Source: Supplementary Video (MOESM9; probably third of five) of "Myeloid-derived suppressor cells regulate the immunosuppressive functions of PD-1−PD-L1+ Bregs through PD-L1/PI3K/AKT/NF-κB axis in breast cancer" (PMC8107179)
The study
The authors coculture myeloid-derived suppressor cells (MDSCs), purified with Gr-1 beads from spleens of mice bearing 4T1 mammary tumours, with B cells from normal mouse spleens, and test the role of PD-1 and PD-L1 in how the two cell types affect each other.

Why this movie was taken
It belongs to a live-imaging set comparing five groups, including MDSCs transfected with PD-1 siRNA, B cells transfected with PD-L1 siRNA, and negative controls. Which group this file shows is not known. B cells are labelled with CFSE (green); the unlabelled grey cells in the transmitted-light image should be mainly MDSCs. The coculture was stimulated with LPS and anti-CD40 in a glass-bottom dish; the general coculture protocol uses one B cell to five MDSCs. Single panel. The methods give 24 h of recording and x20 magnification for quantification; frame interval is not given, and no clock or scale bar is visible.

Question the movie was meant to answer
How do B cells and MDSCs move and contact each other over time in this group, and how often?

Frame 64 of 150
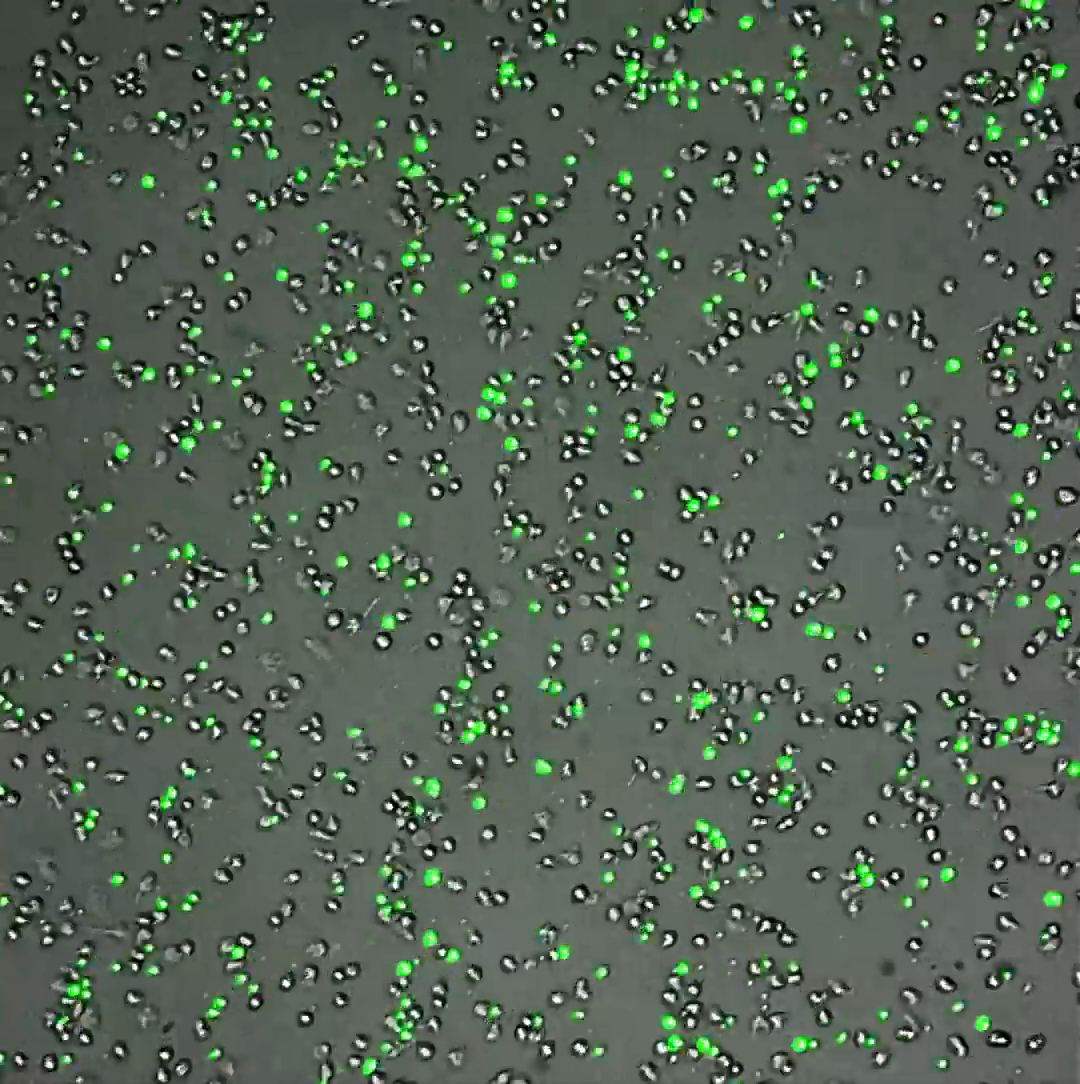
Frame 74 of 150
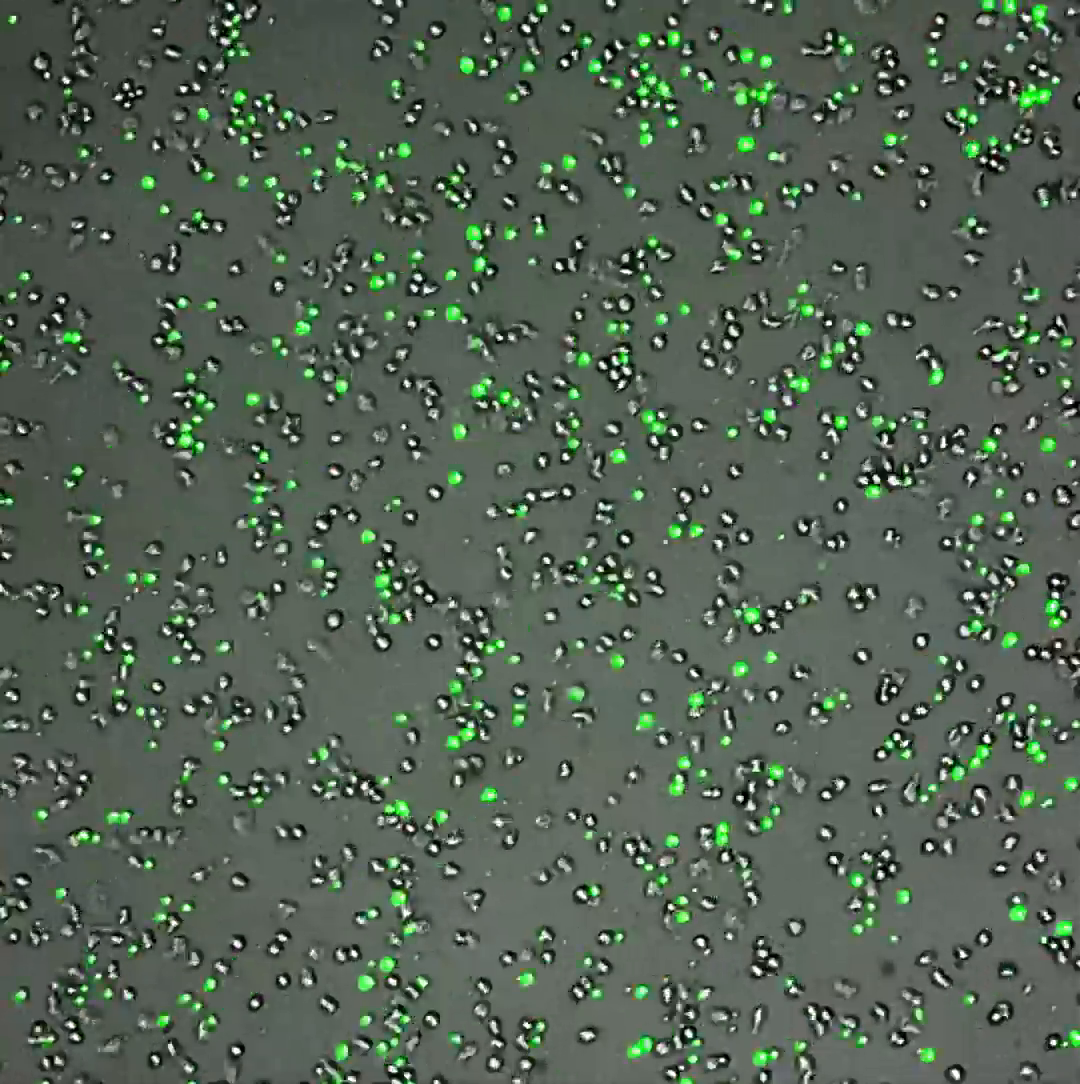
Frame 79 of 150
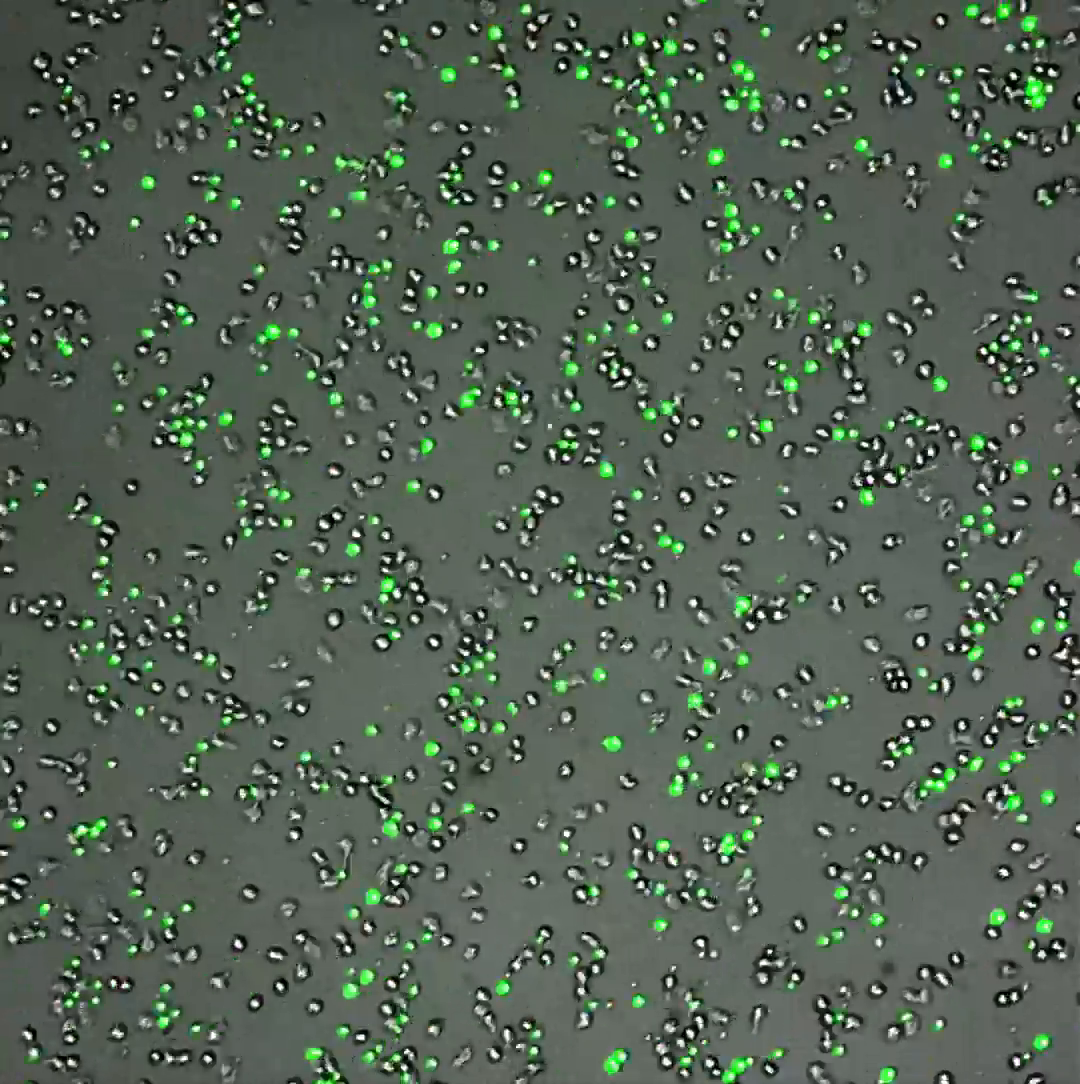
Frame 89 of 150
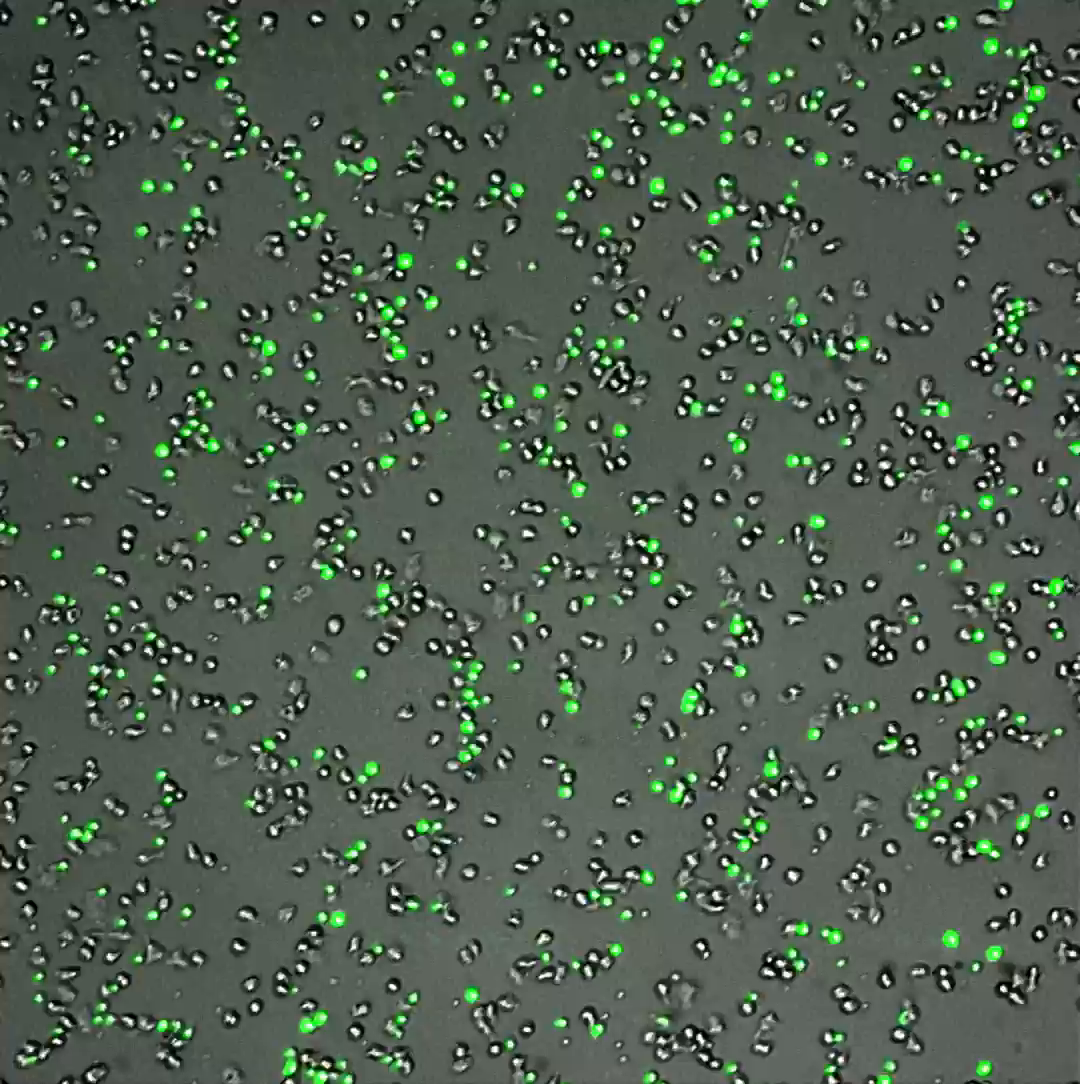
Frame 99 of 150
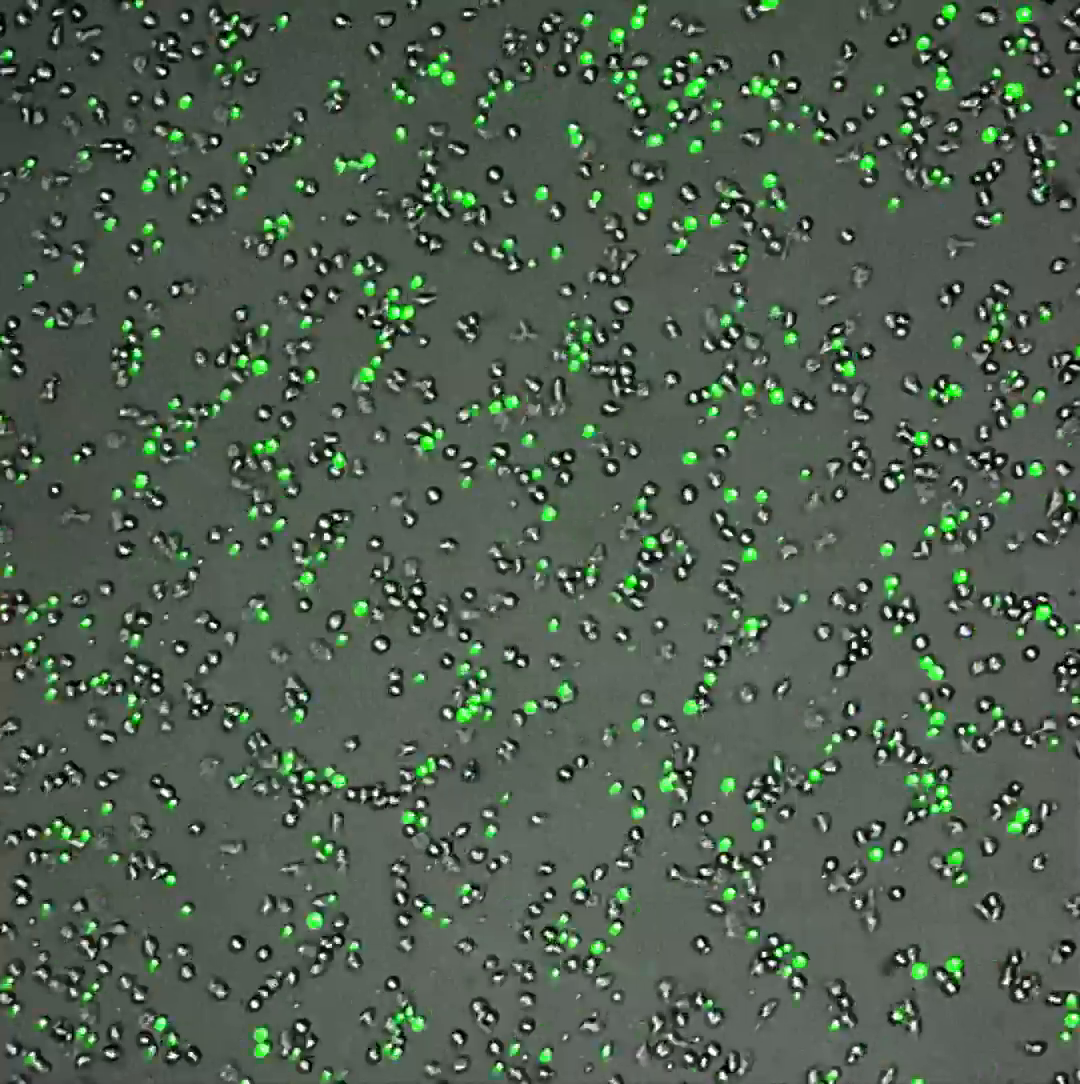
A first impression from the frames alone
A myeloid cluster climbs as a unit against the B-cell drift. A packed group of about four or more unlabelled cells, probably MDSCs, moves upward by several body lengths over successive distinct images. It stays together while nearby B cells are displaced left and downward. Passive transport would carry it the other way, so collective crawling or towing by one motile member is inferred. Single neutrophils crawling against flow are known (PMC10503216). A cohesive upstream-moving cluster of suppressor cells is not explained by the background. The group then levels off and becomes less compact, so the behaviour is limited in time. It is one group, and its members are matched across sparse images.

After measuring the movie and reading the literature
One clump of suppressor-like cells shifts upward
In a dish of mixed immune cells, one small clump of unlabelled cells shifts about four cell-widths upward while many nearby B cells drift down and left, but the unlabelled cells around it hardly share that drift, so one clump does not show that cells were moving together against a current.

Two tests this claim needs could not be run: following each cell's identity, and measuring flow at the spot. A third, whether a leading cell predicts where clumps go, came out against towing (109 steps, mean cosine -0.12, p 0.94). So the claim kept is narrow: 1 group in 1 movie, over 7 distinct images.

Myeloid cells spread and crawl on glass; resting B cells attach weakly (established knowledge). In frames 69-99, which hold seven distinct images, a tight group of unlabelled cells goes from about (878,705) to (859,648), a net 57 pixels upward, about four cell diameters. A nearby unlabelled cell stays in place but for about 5 pixels downward, and the grey field does not shift, so the stage did not move. B cells drift about 10 pixels left and 5 down per image, and (-7.0,+5.7) near the group; some are stuck.

The step from there to collective movement against transport is not established. Unlabelled neighbours have almost no net displacement (n=231; centroid two pixels downward without linking), so the B-cell drift does not show what passive unlabelled cells would do. The group was not climbing before frame 69. Other clumps also shift: a looser linker gives 13 of 69 chains of at least 40 pixels, nine down and four up, not checked one by one.

Several measurements favour the first reader. With a stricter linker this group is the largest and straightest mover of 12, and only 3 of 12 went up. Clump chains have a weak downward mean, (-2.8,+5.5) pixels over four steps, so the climb does oppose a small bias. A pale spread cell lies on the upper side in several images, as towing would need. Cohesion is partly supported: a core of about four is visible in most images, but counts change and cells join and leave.

Clump shifts of this size occur in MOESM8 (12 of 80, not drift-corrected) and MOESM11 (2 of 79), not in MOESM7 or MOESM10; upstream direction was not tested there.

The paper uses the movies to count contacts; Fig. 3b,c and the supplement legend do not analyse clump movement. The nearest opened paper shows single neutrophils crawling against flow. I judge ordinary crawling with partial exchange most likely (65%), inferred and not shown. Imaging every 30 seconds with labelled nuclei and beads would decide.

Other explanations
Exclusive shares with the best explanation. 1) Towing by one motile leader, 15%. For: a pale spread cell lies on the upper side in frames 69-84 and the core then goes up (by eye). Against: over 109 moving cluster steps the side of the pale cell did not predict the next step (mean cosine -0.12, 44% positive, permutation p 0.94); without this group -0.14 over 104, leaving about +0.27 for its own 5 steps (derived); clusters with and without a pale cell had equal median steps, 10.1 and 10.2 px. The detector is crude, so this fails to support rather than excludes. 2) Mostly different cells regrouping at successive places, 14%. For: changing counts, long intervals. Against: a tight core of about four round cells in most images. 3) Stage drift or local upward current, 3%: stationary cell, no grey shift, B cells going the other way. 4) Active upstream response to flow, 3%: flow not measured; unlabelled cells show no upstream bias.

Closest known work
Nearest opened: PMC10503216, single neutrophils crawl against imposed flow on endothelium, ICAM2-dependent, about half upstream. Same: myeloid movement opposite to a transport direction. Differs: here one group, on glass, with no measured flow. PMC10651737 (opened): review of upstream leukocyte migration, single cells in passages read. PMC9221529 (opened): mouse MDSC migration with 4T1 cells in a 3D model; no cohesive moving cluster in passages read. PMC4965216 (opened): antibody-induced neutrophil aggregates with reduced gel entry; no travelling clump in passages read. PMC7669268 and PMC10777075 (abstracts only): recruitment into swarms. What is left as new is one unlabelled clump shifting about four cell widths, mechanism untested; no exact match in 7 searches of titles and abstracts.

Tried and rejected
Cross-correlation for stage drift or current: none in grey. Displacement distributions for grey drift: peak at zero, slight (+2 px) downward centroid near the group. Stringent census: this group ranks first of 12, against an ordinary reading. Loose census: missed this group, so cannot rank it, and its chains were not checked by eye. First pale-cell detector also marked round cells and was replaced; leader-cell test negative. One cross-movie run failed part-way on a software argument and was rerun. Not run: hand tracking of every member, drift-corrected census of MOESM8, test for upstream clumps in other movies.

